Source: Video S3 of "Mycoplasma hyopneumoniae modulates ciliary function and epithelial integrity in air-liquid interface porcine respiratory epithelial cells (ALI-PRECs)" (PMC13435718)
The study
The authors grow primary tracheal epithelial cells from three 6-week-old pigs at an air-liquid interface for about 4 weeks, so that they differentiate into a ciliated, pseudostratified epithelium on transparent transwell inserts. They add the pig respiratory bacterium Mycoplasma hyopneumoniae (Mhp) strain 232 and follow the cultures over days.

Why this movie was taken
It belongs to the time-course comparison of cultures from different animals. Cultures received mock inoculum or Mhp (10^7.84 CCU/mL in this experiment, 2 h exposure, then washed). The images are greyscale light microscopy with no fluorescent marker. Layout is a labelled grid: columns are mock (A), then Mhp-inoculated cultures from pig 1 (B), pig 2 (C) and pig 3 (D); rows 1 to 6 are 24, 48, 72, 96, 120 and 144 h post-inoculation (hpi). All time points are shown together, so playback does not run from 24 to 144 h. Which pig the mock panels come from, and the frame interval, are not stated. Each panel has a small scale bar, value not readable here.

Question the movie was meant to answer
How do the appearance and continuity of the cell layer compare between mock and Mhp-inoculated cultures, between pigs, and across time points?

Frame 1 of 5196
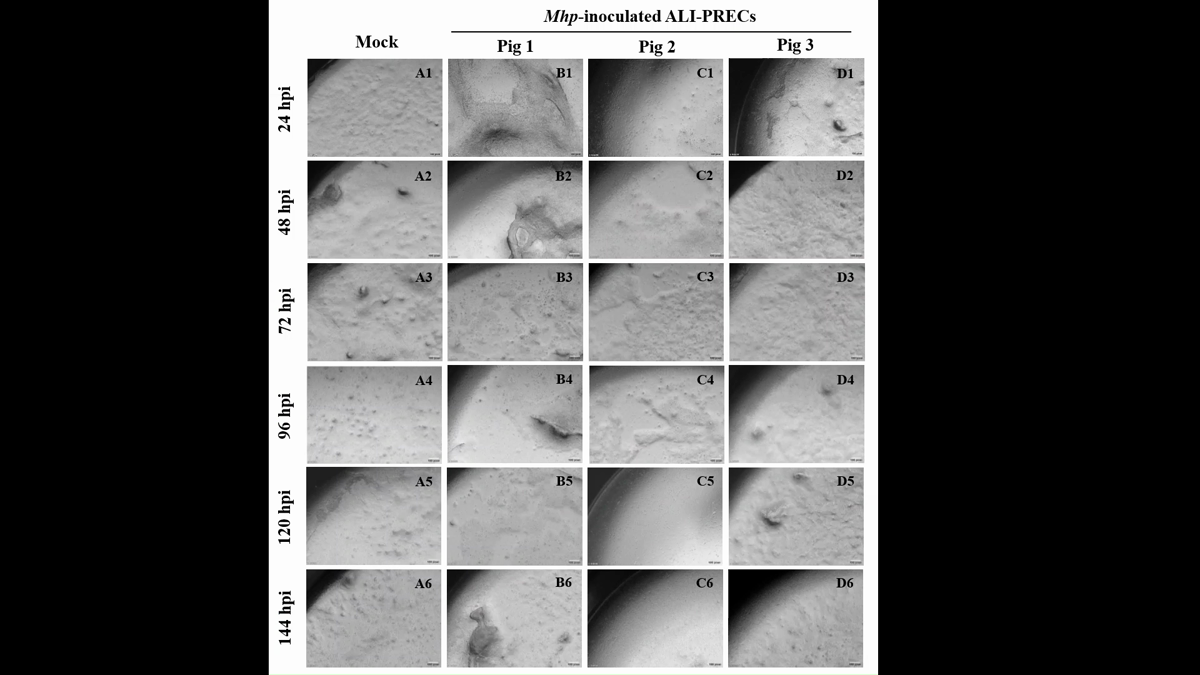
These cultures rebuild the lining of the pig trachea: basal cells anchor a pseudostratified sheet, tight junctions seal it, and secretory and ciliated cells face the air, where beating cilia normally carry mucus and trapped microbes away. Mhp, a wall-less bacterium, is known from other work to attach to cilia through adhesins of the P97/P102 families, causing ciliary stasis and loss. The experiment asks whether, and in which animals' cells, that surface infection progresses to failure of the whole sheet.

The mock epithelium mostly keeps a continuous, uneven surface, although dark clumps at 48 and 72 hpi, probably mucus or shed cells, show that some debris arises without bacteria. Pig 1 cells look most disrupted: by 24 hpi the layer is folded around a sharply bordered clear area, and rolled sheets appear at 48, 96 and 144 hpi, suggesting that cells still joined to one another have lost their hold on the insert. Pig 2 cultures show smooth gaps at 48–96 hpi; their nearly featureless fields at 120–144 hpi could be bare membrane or a flat, thin layer. Pig 3 cells largely retain a textured layer, with local clumps and a patchy margin at 24 hpi. Damage does not rise steadily with time, so field or well differences may contribute. One still cannot reveal ciliary beating.

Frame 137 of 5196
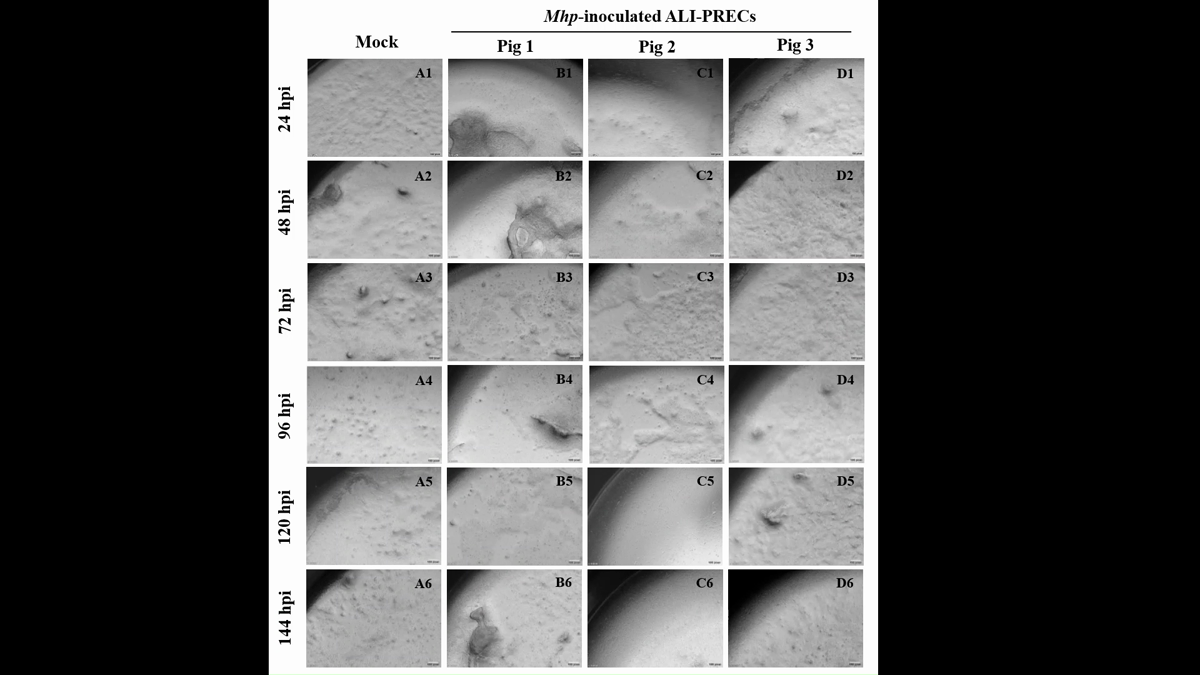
The 24 hpi cultures are being surveyed across the insert, so the new views are other parts of the same layers, not cells moving or dying during this interval; the later rows stay still.

In pig 1, the survey passes from the folded layer to a thick, lobed mass beside a broad smooth zone near the rim. This supports detachment as a connected sheet: cell-cell junctions probably hold while basal anchorage fails, letting actomyosin tension gather the epithelium into folds. The smooth zone may be bare membrane or a thin residual layer.

Pig 2 cells at 24 hpi show no comparable fold or large gap in the areas viewed, only scattered bumps and a local granular patch, perhaps mucus or shed cells. The patchy margin in pig 3 follows the insert rim while the interior stays textured. Because mock cells show a similar margin at 120 hpi, it is probably an edge effect, weakening any reading of it as infection damage.

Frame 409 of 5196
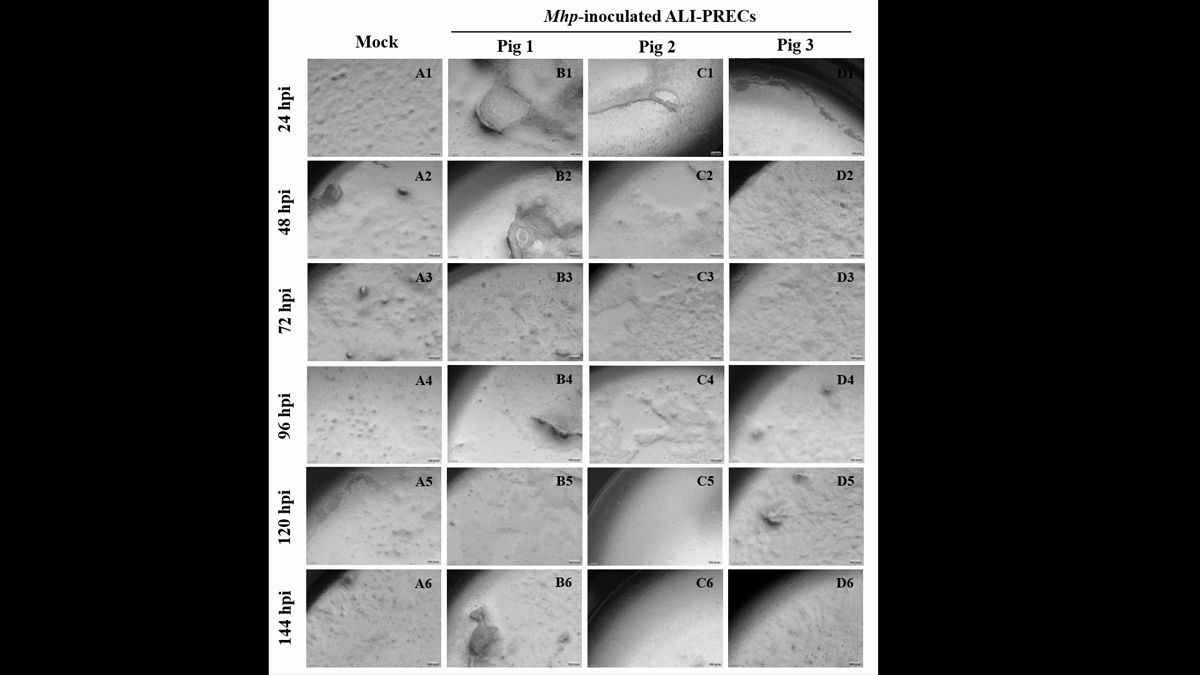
The pig 2 epithelium has already lost continuity in places by 24 hpi, beyond the more even stretch viewed first. As the survey moves on, its layer shows rounded smooth areas edged by granular cell bands, then a narrow ridge near the rim that splits around a small lens-shaped opening. Cells still joined by junctions probably pull on one another, rounding the gaps and drawing the tissue between them into strands. The smooth areas could still hold a thin cell layer.

Pig 1 cells are missing or very thin over a broad, nearly featureless tract inside the rim, with ragged granular remnants along one side. Next to it, tissue is heaped into a thick, rounded, sac-like fold with creases around it, further support for detachment as a connected sheet. The pig 3 layer has its ragged band only along the rim, with continuous tissue inside, so an edge effect remains likely. Mock cells stay continuous in the areas viewed, so these large defects occur only in inoculated cultures so far, though mock of unstated donor origin cannot exclude pig-specific fragility.

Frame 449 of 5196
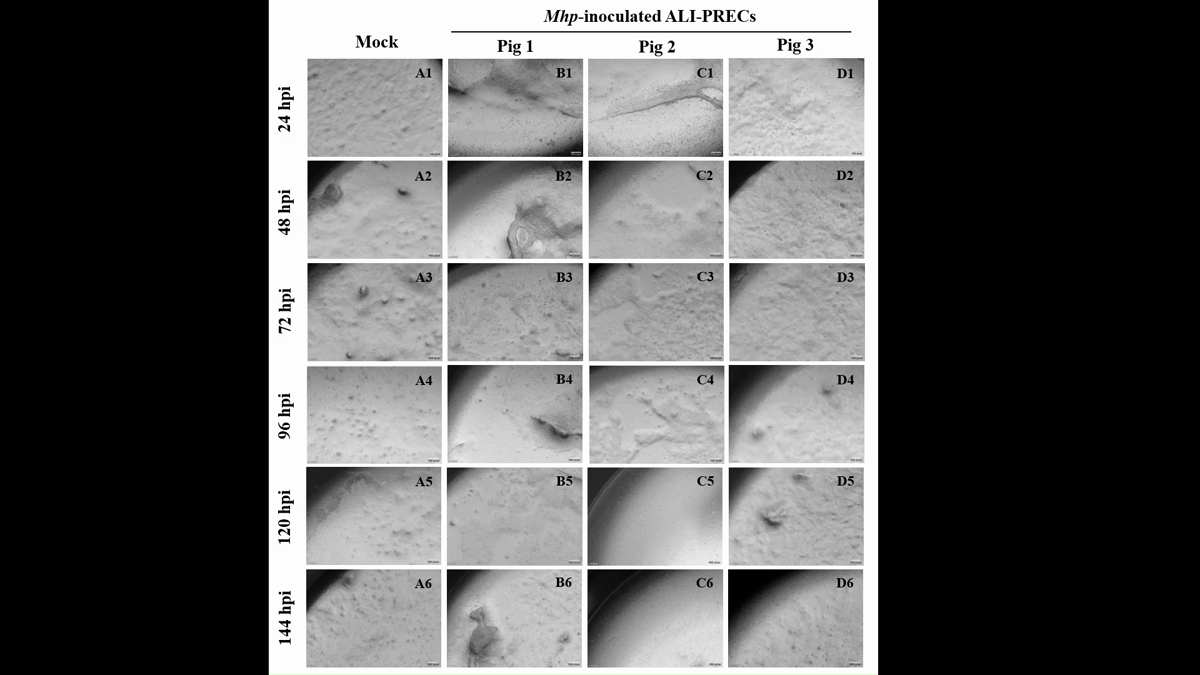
The pig 2 epithelium at 24 hpi appears gathered along a long seam rather than simply perforated. As the survey slides along the same ridge, it tapers from the lens-shaped opening into a thin line, with a grainy band along one side. The ground on the other side is pale but stippled, unlike the clear opening, so scattered or rounded cells, or a thin residual layer, may remain there. The ridge is therefore probably a contracted sheet edge or a fold, either of which would form if intact junctions transmit tension while attachment to the insert weakens.

Pig 1 cells show a similar pattern: the sac-like fold gives way to a narrow ridge bordering a smooth, speckled zone toward the rim, so the tissue is heaped in one place and sparse beside it.

The pig 3 layer, viewed from rim to interior, is coarsely ridged but unbroken, strengthening the edge-effect reading. Mock cells stay continuous. Pig 3 cells thus retain their sheet despite the same inoculum, consistent with donor differences, though well variation remains possible.

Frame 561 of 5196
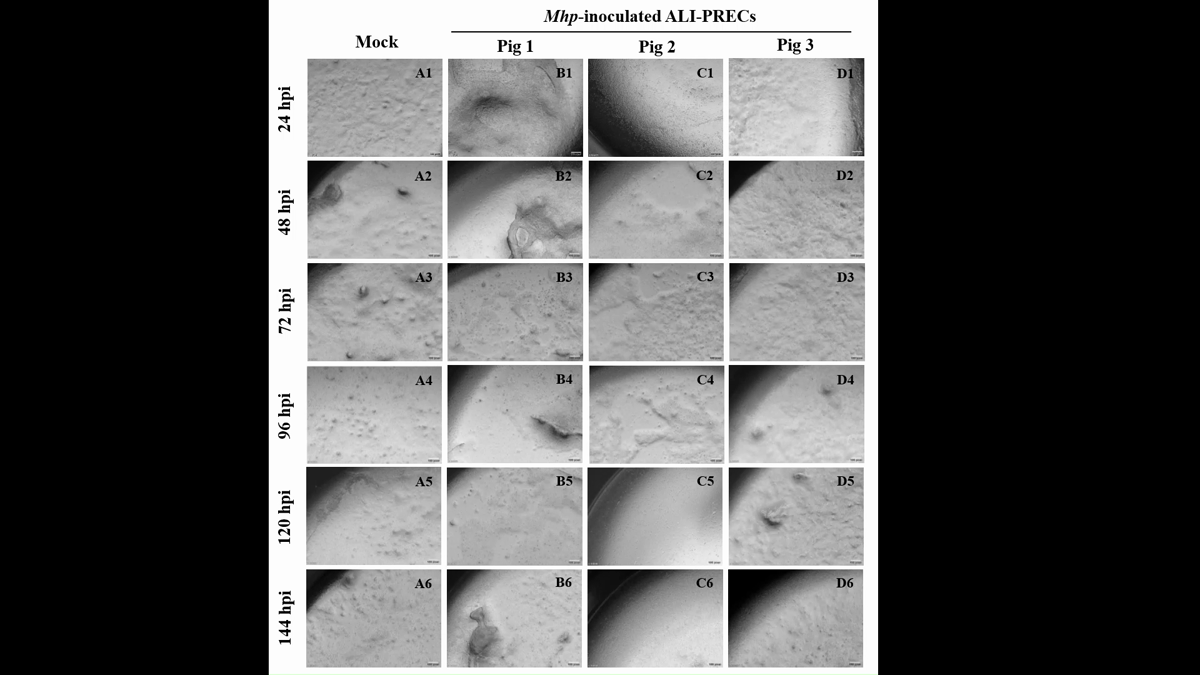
The pig 2 epithelium at 24 hpi appears gathered only locally: followed along its length, the ridge and its grainy band taper and fade into pale, stippled ground that looks similar on both sides. A free sheet edge should keep separating covered from bare insert, so this ending favours a fold or contracted strand. The stippled ground, denser toward the rim, could be a thin residual layer or scattered rounded cells.

The pig 1 survey has come round the insert to the dark-crested mound beside the clear area of its opening field, now seen with creases running from the crest and textured tissue extending almost to the rim. Detachment is therefore probably partial: remaining anchored regions would resist junction-transmitted tension and make the lifted tissue buckle.

The pig 3 layer stays coarsely textured inside, becoming smoother just before a dark, ragged rim band. That smooth zone may be thinner epithelium or uneven lighting near the wall. Mock cells remain continuous, so the contrast at 24 hpi holds.

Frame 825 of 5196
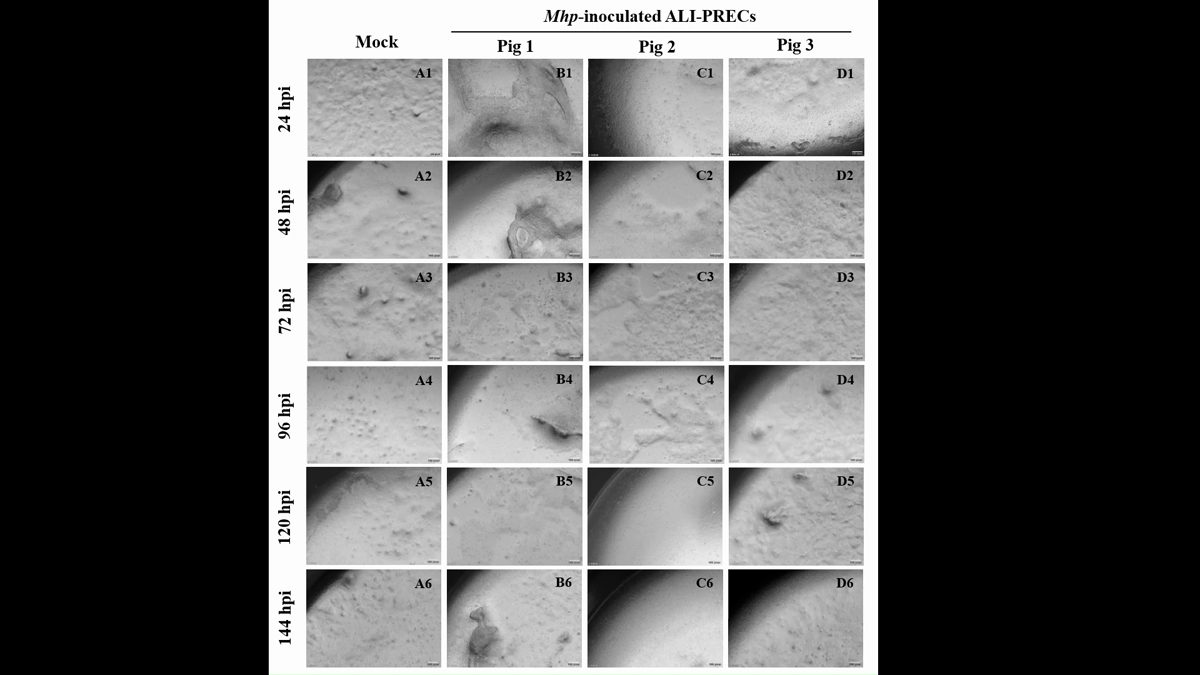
The pig 1 epithelium around its 24 hpi opening looks like a folded frame of tissue rather than the edge of an otherwise intact sheet. As the survey passes the angular clear area again, tissue borders it on all sides, and paler, smoother ground lies beyond parts of this frame. The view then settles back on the opening field and stays there, so the mound beside the clear area is the same feature, not a second example. Cells that keep their junctions while losing basal anchorage would probably be drawn into bands like these. The opening's straight edges, unlike the rounded gaps in pig 2, would fit a border held taut between surviving anchor points, although a brittle tear could look similar.

Pig 2 cells show no new ridge or large opening along this stretch of rim, only stippled ground and a passing granular patch, so its defects look regional.

The pig 3 interior remains continuous and coarsely folded, with an isolated dark clump, probably mucus or shed cells. Its smooth zone and ragged dark band recur where the survey reaches the rim again, further favouring an edge effect. Mock cells stay continuous with only small dark specks, so such debris alone is not evidence of infection damage.

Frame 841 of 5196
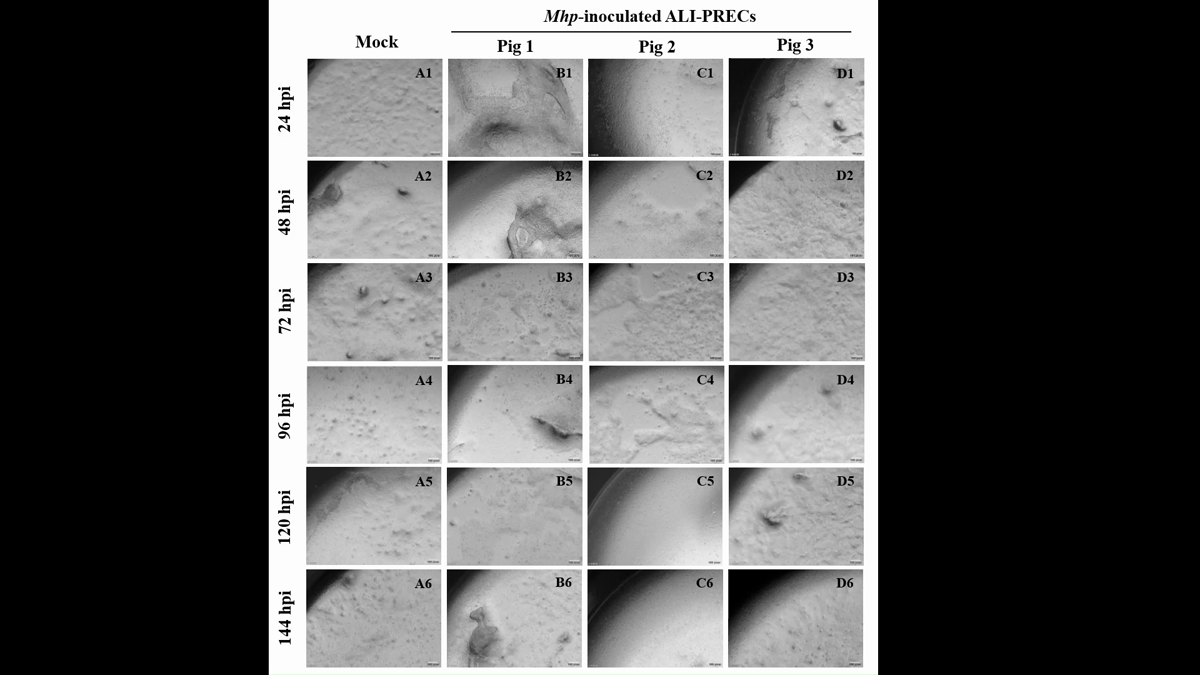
No cell layer visibly changed in this interval: the pig 3 and mock views at 24 hpi jump back to about where their survey began, while the pig 1 and pig 2 fields stay still. These fields were already counted, so they add no independent evidence about tearing or continuity.

The repeat does allow a closer look at the pig 3 epithelium, which remains a connected, uneven sheet with local irregularities: dark irregular patches just inside the insert rim, a small knob with fine creases radiating from it, and a dark curved clump beside a strand farther in. The creases suggest that joined cells are puckered around one point, probably by local tension or a small fold. The clump could be mucus, shed cells or curled epithelium, and mock cultures carry similar clumps at 72 hpi. The patches resemble the mock margin at 120 hpi, so they still fit an edge effect. The mock sheet is continuous close to its rim, so the pig 1 contrast holds at 24 hpi.

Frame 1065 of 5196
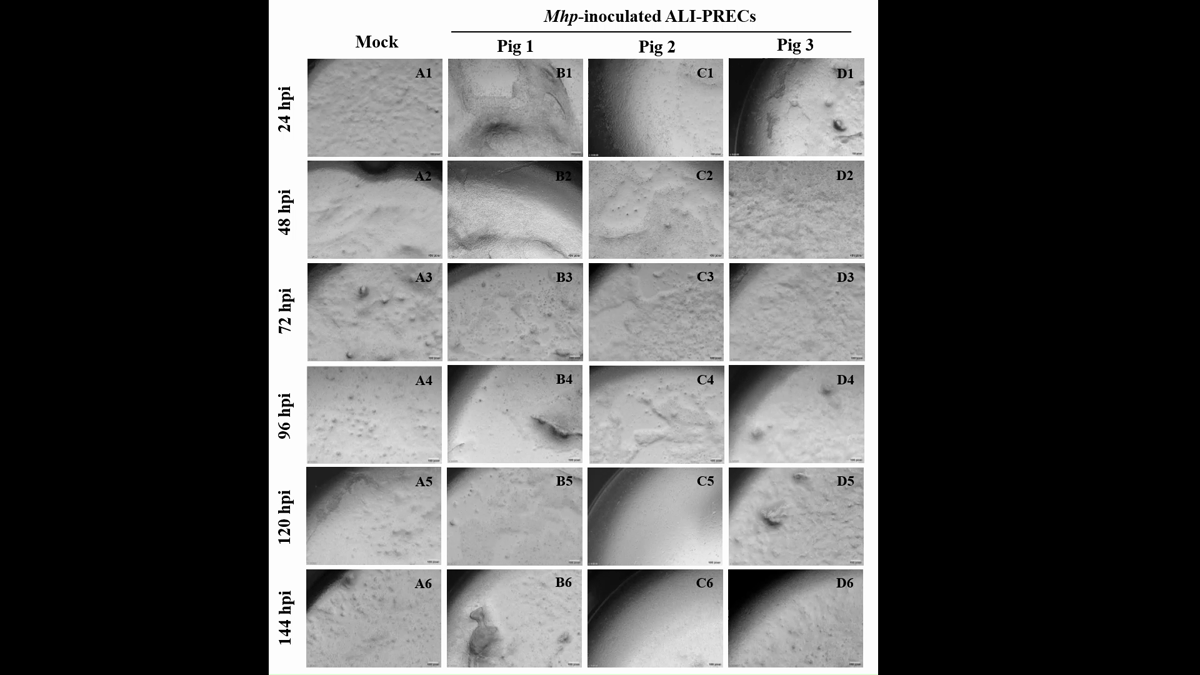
The survey has moved to the 48 hpi cultures, so the new views are other places in the same layers, not new damage. The pig 1 epithelium appears pulled away from its rim: the crumpled, looped mass continues as a long dark ridge roughly following the insert wall, with a pale, finely granular band between them. A sheet peeling inward and bunching at its edge would produce this if cell-cell junctions outlast basal anchorage. The granular band may hold residual basal cells, or be membrane with debris.

Pig 2 cells form grainy islands around a broad, smooth, irregular gap dotted with small round bodies, probably rounded or shed cells. Its embayed, partly angular border weakens my earlier contrast between angular openings in pig 1 and rounded ones in pig 2.

The pig 3 sheet stays coarse and unbroken into the interior. The mock sheet carries shallow folds near its rim but no gap, so gentle folding alone does not indicate infection damage.

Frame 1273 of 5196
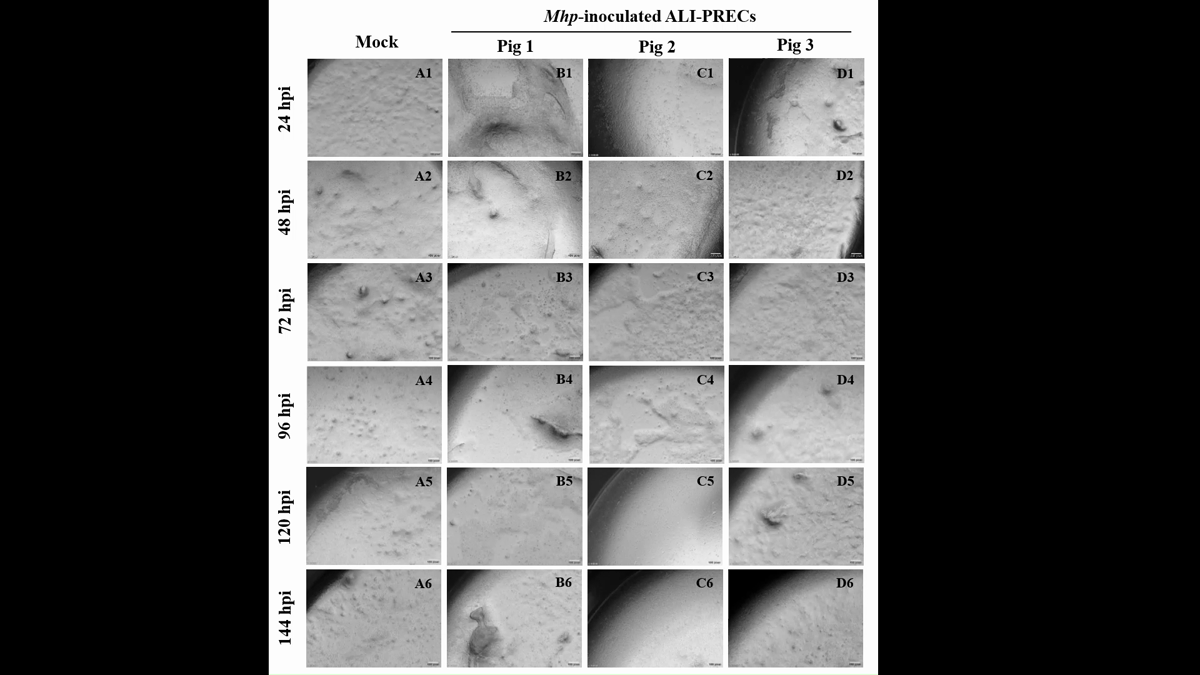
The pig 1 epithelium at 48 hpi has an interior that looks largely stripped, a change of location in the survey rather than new loss. The dark ridge leads to a curled, looped border around a broad, bright, smooth area holding a detached-looking flap and a dark clump, while the granular band lies on its rim side. This weakens my reading of a sheet peeling inward from the rim: tissue may instead have rolled back from an interior opening, leaving a rim remnant. Curling would fit intact junctions and contractile tension acting on a freed edge. The ridge then fades, and a narrow slit-like feature near the rim could be a second tear or a fold.

Pig 2 cells beyond the gap form a grainy, bumpy layer reaching the rim, so their loss remains patchy. The pig 3 sheet is coarse and unbroken to its edge. Mock cells keep a continuous sheet despite mounds and a dark round body, probably mucus or shed cells, so such clumps do not themselves indicate loss of anchorage.

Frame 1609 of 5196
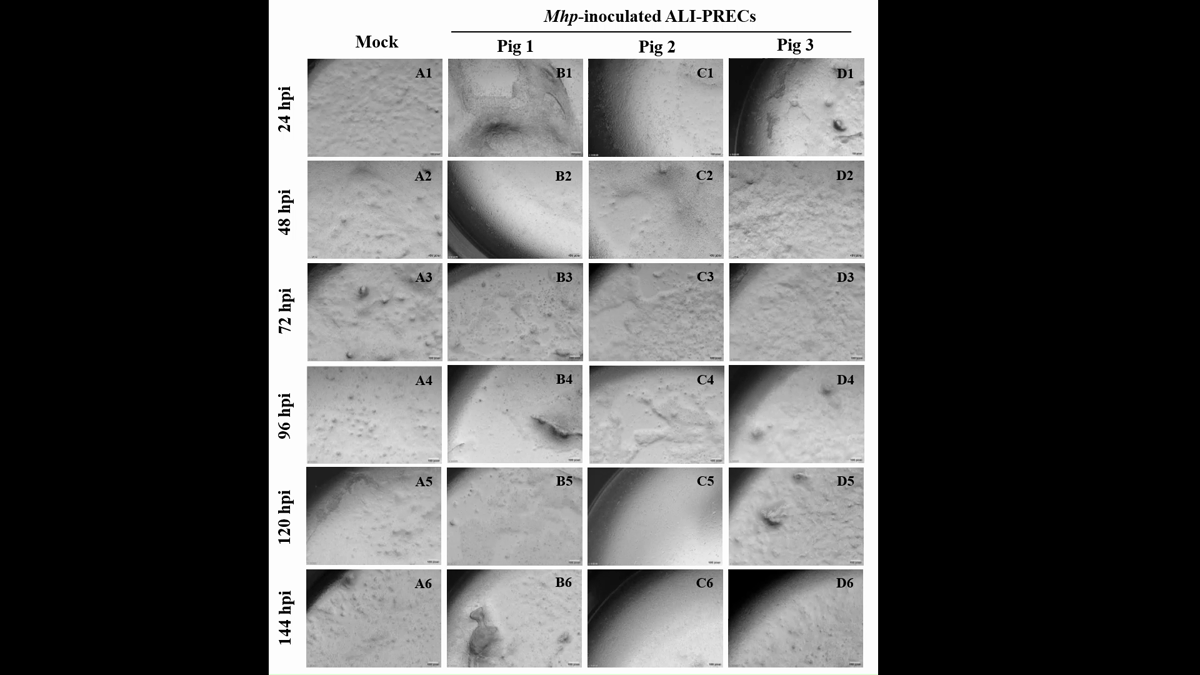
The pig 1 epithelium at 48 hpi seems to have lost most of its cover along this stretch, still a survey across one culture rather than loss happening now. The slit-like feature I noted resolves into a long, crinkled, double-edged strip that frays out, so it is more likely a rolled or folded band of epithelium than a second tear. Beyond it, a dark mass tapers through a thin strand to a small clump, as joined cells would if tissue gathered while junctions held. A nearly featureless field then runs toward another part of the rim, with only fine specks. This is probably bare membrane, though a very thin layer cannot be excluded.

Pig 2 cells remain as a bumpy layer beside smoother ground, with puckered creases around one point that suggest local tension. The dark, looped line there has such an even width that it may be a stray fibre rather than a torn edge. Pig 3 and mock sheets stay continuous, so the difference between donors' cultures holds at 48 hpi.

